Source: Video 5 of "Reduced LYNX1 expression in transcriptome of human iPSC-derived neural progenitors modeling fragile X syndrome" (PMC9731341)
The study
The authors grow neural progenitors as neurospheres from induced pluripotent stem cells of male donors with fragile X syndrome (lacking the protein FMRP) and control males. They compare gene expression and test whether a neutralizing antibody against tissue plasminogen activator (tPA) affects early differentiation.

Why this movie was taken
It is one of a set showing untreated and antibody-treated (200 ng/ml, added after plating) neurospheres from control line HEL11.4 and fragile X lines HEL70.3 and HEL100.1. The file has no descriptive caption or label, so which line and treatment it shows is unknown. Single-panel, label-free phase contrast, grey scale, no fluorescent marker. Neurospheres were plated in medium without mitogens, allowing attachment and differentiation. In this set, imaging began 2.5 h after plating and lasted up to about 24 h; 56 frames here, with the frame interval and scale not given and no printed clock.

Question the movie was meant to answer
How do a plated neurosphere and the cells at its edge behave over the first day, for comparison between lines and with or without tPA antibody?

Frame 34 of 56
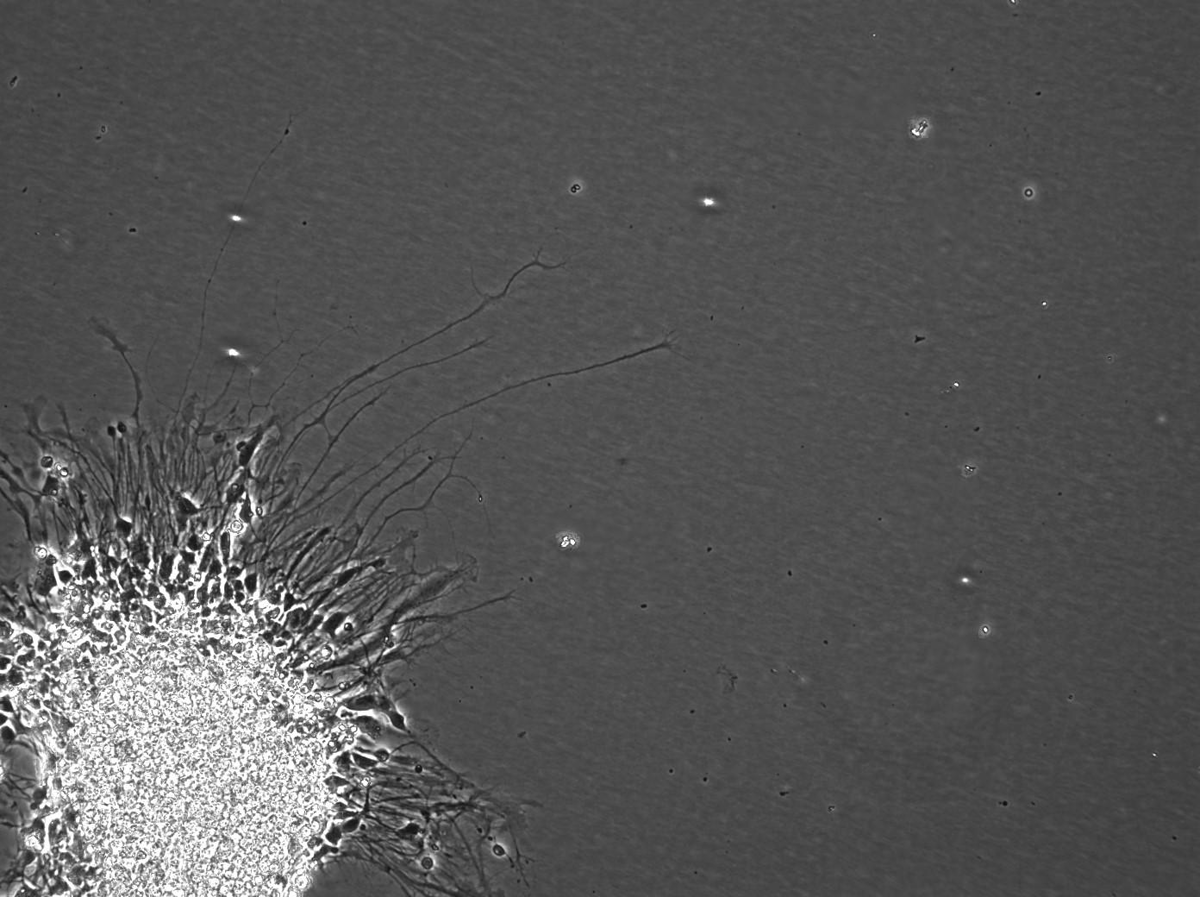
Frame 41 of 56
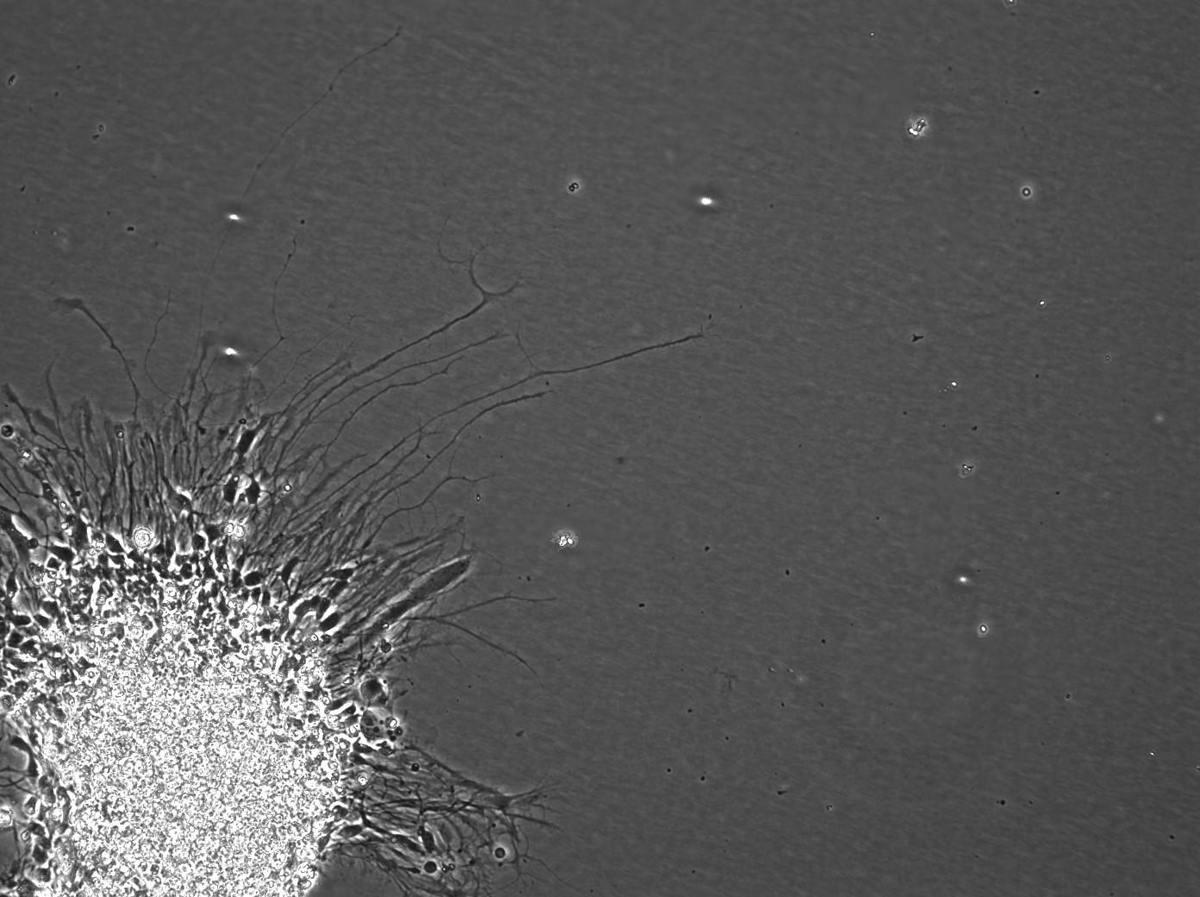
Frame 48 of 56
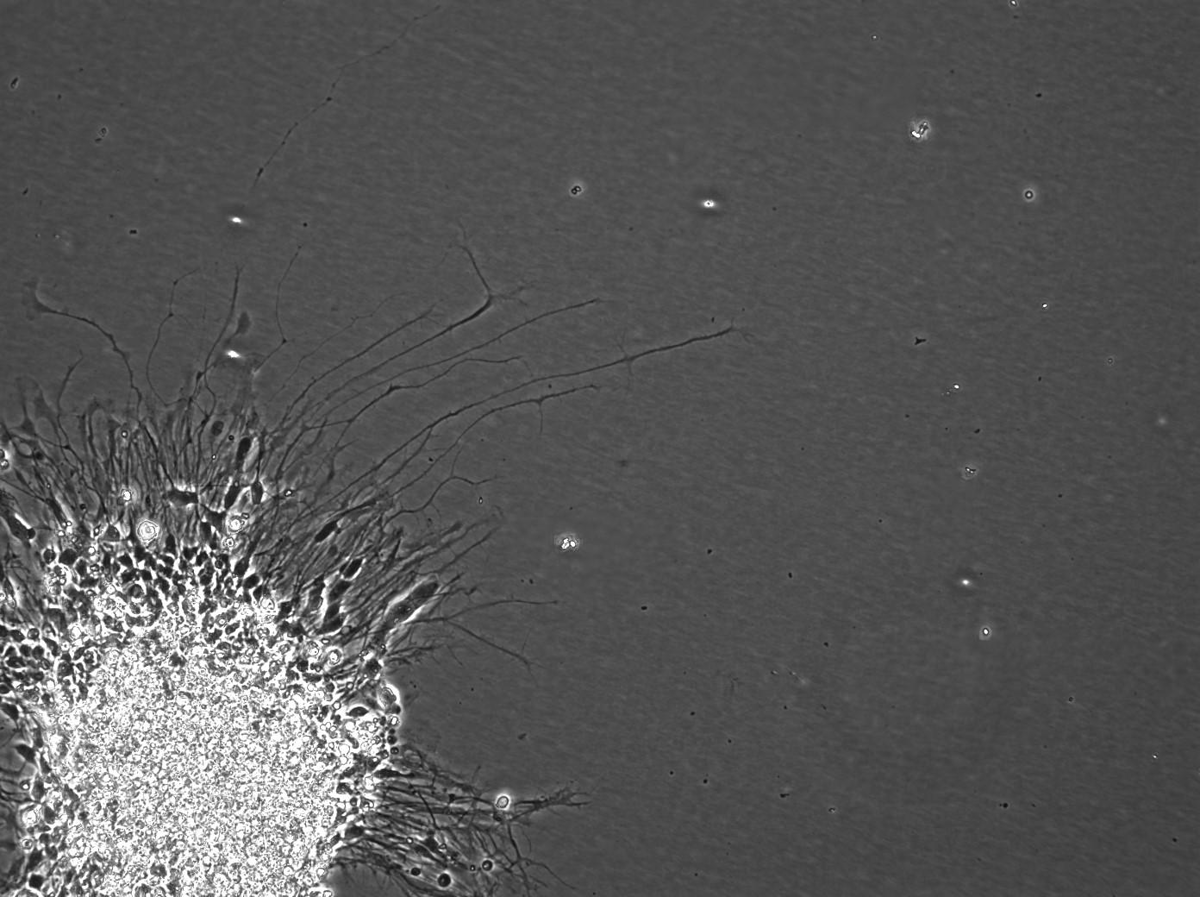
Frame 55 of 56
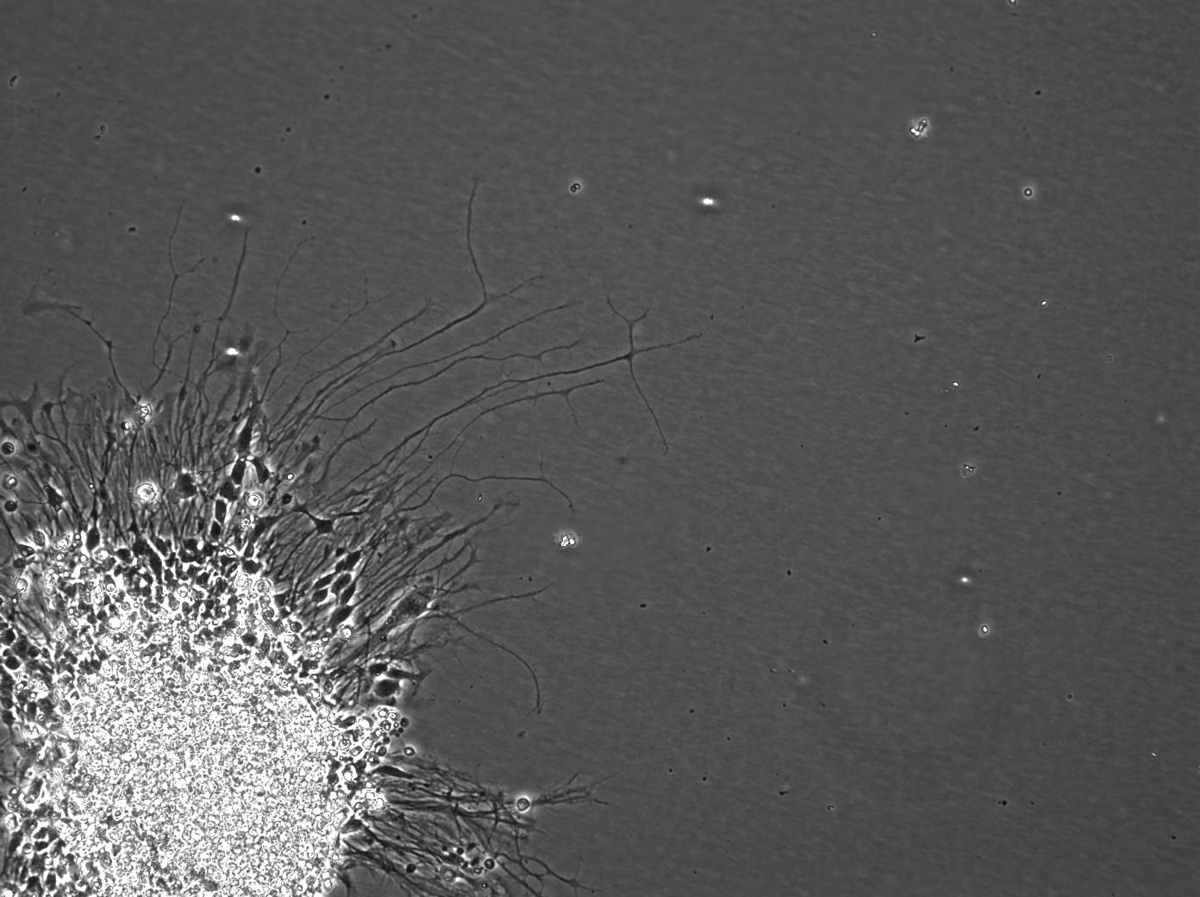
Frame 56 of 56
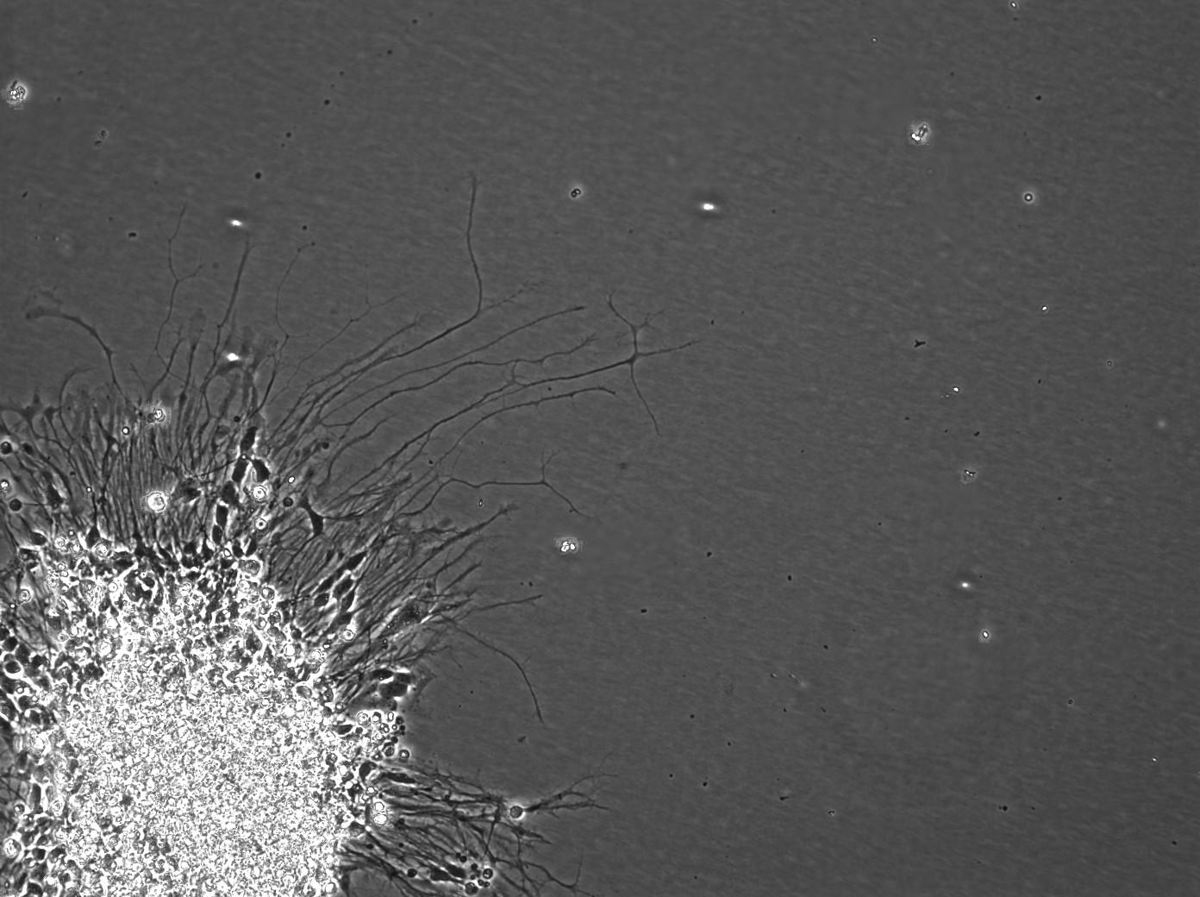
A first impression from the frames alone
The longest process fragments into fixed beads in one frame step after recovering from an earlier retraction. Seen: the process retracted by over a third and regrew past its old limit by frame 41. Local swellings then strengthened, and between frames 48 and 49 its whole visible length became a row of beads that stayed in place, with no clear shaft between them. Neighbouring processes kept growing. Known: axons bead after mechanical, metabolic or calcium injury, sometimes reversibly. Inference: an abrupt process-wide failure, such as calcium entry with cytoskeletal breakdown or snapping under tension, fits better than orderly retraction. The earlier retraction and swellings may mark a weakened shaft.

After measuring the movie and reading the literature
Longest process fades near its base, then fragments
In one movie, the part of the longest outgrowth nearest a human neural progenitor sphere faded from view while the outer part went slack, and roughly an hour and a half later that outer part turned into a row of fixed droplets within one frame interval, much as a cut nerve fibre does.

First, what is missing. This is one process in one movie, with no confirmed repeat in five others. Severance, calcium, SARM1 and the parent cell's fate cannot be tested in unlabelled phase contrast, and the lag rests on a frame interval inferred from a figure.

The observation itself is real. The longest process is continuous in frame 48 and a row of separate round beads in frame 49; the main beads then stay within a few pixels to the end. Line contrast falls by almost half in that step and the remainder is the beads. Sharpness is unchanged and neighbours stay crisp. Most beads sit on swellings detectable one frame before. The earlier retraction by over a third of visible length, and regrowth past the old limit, are also there.

The first reader missed an earlier step. The basal shaft, between the sphere and the first bright speck, is continuous through frame 44 and fades at frame 45 (0.070 to 0.015). In that frame the distal shaft kinks: path over chord is 1.017-1.026 in frames 41-44 and 1.038-1.040 in 45-48, as expected if tension is released. The distal part remains continuous for four frames, then fragments. Matching Video 1 to the 6 h and 12 h stills of Fig. 3A gives about 24 min per frame, so the lag is roughly 1.6 h (1.2-2 h).

Loss of connection, a latent period, then synchronous fragmentation resembles Wallerian degeneration. The nearest paper opened, PMC3780720, shows cut zebrafish axons with a lag of about 3 h and sometimes synchronous fragmentation. Human LUHMES neurites also fragment after cutting, scored mostly at 18 h (PMC11742042). Snapping under tension at frame 49 is unlikely because slack was already present.

Against this reading, basal contrast is 0.018-0.030 in frames 46-48, a faint trace is visible there, and basal beads appear only at 48-49, nearly together with the distal ones. A thinned but connected thread is therefore possible. The distal darkening at frame 45 is modest. A growth cone beside the shaft in frames 40-44 is adjacency, not cause.

The bead detector finds the main event and no clear repeat, but not every hit was inspected, dense arbors limit it, and a short row of specks in Video 4 was not followed up. The passages and Fig. 3 of the source paper do not show the event. No link to fragile X or the antibody can be made. What remains new is only the setting: no imposed injury, first-day human progenitor culture, once.

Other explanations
1) First reader's version: a weakened but connected process fails along its whole length at 48-49 (calcium entry or snapping). For: beads form on earlier swellings; proximal and distal beads appear nearly together. Against: slack already at 45, so snapping under tension at 49 is unlikely; calcium untested. About 0.17.
2) Proximal shaft thinned below visibility as material moved outward, then the whole neurite pearled. For: residual trace at 46-48, some distal darkening at 45. Against: one-step fading with sudden slack. About 0.17.
3) Parent cell died or moved inside the sphere and the neurite degenerated secondarily. Cannot be seen. About 0.10 as a distinct cause.
4) Focus, registration or splice: excluded by stable sharpness and sharp neighbours. Under 0.01.
Another growth cone crawled beside this shaft in frames 40-44: adjacency only, no test of cause.

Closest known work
Nearest: PMC3780720 (opened): laser-cut zebrafish lateral line axons; lag about 3 h, then beading and fragmentation, sometimes synchronous (continuous at time 0, fragmented two minutes later); it says trigeminal arbors degenerate somewhat faster. Same: lag, then synchronous fragmentation of a detached segment. Differs: imposed cut, in vivo, fish neurons.
PMC11742042 (opened in passages): cut neurites of human LUHMES spheroids, fragmentation scored mostly at 18 h; NMNAT2 lost within 2 h, NAD+ depleted in 4-6 h. Same: human neurites fragment after disconnection. Differs: deliberate cut, population measure, slower.
PMC8973397 (abstract only): calcium rise just before fragmentation of cut mouse axons.
PMC5312526 (abstract only): spontaneous axon retraction in Xenopus neurons.
Left as new: only that it happened without imposed injury in a first-day human progenitor culture, once.

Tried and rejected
Focus loss, drift, brightness change. First whole-movie scan gave no output; second detector failed its positive control in the main movie, so its negatives are not used; third passed it, although it also flagged debris and a non-linear cluster in the main movie at frame 36. Video 2's dotted trail is present at frame 1 and unchanging, so its origin cannot be read. Video 1 cluster rejected as debris. Not testable here: proof of severance (membrane dye or electron microscopy), calcium, SARM1, tubulin, parent-cell fate, cell identity, line or antibody effect (file unlabelled). Searches for neurite rupture, axon shedding and progenitor process breakage gave nothing closer by title or opening.

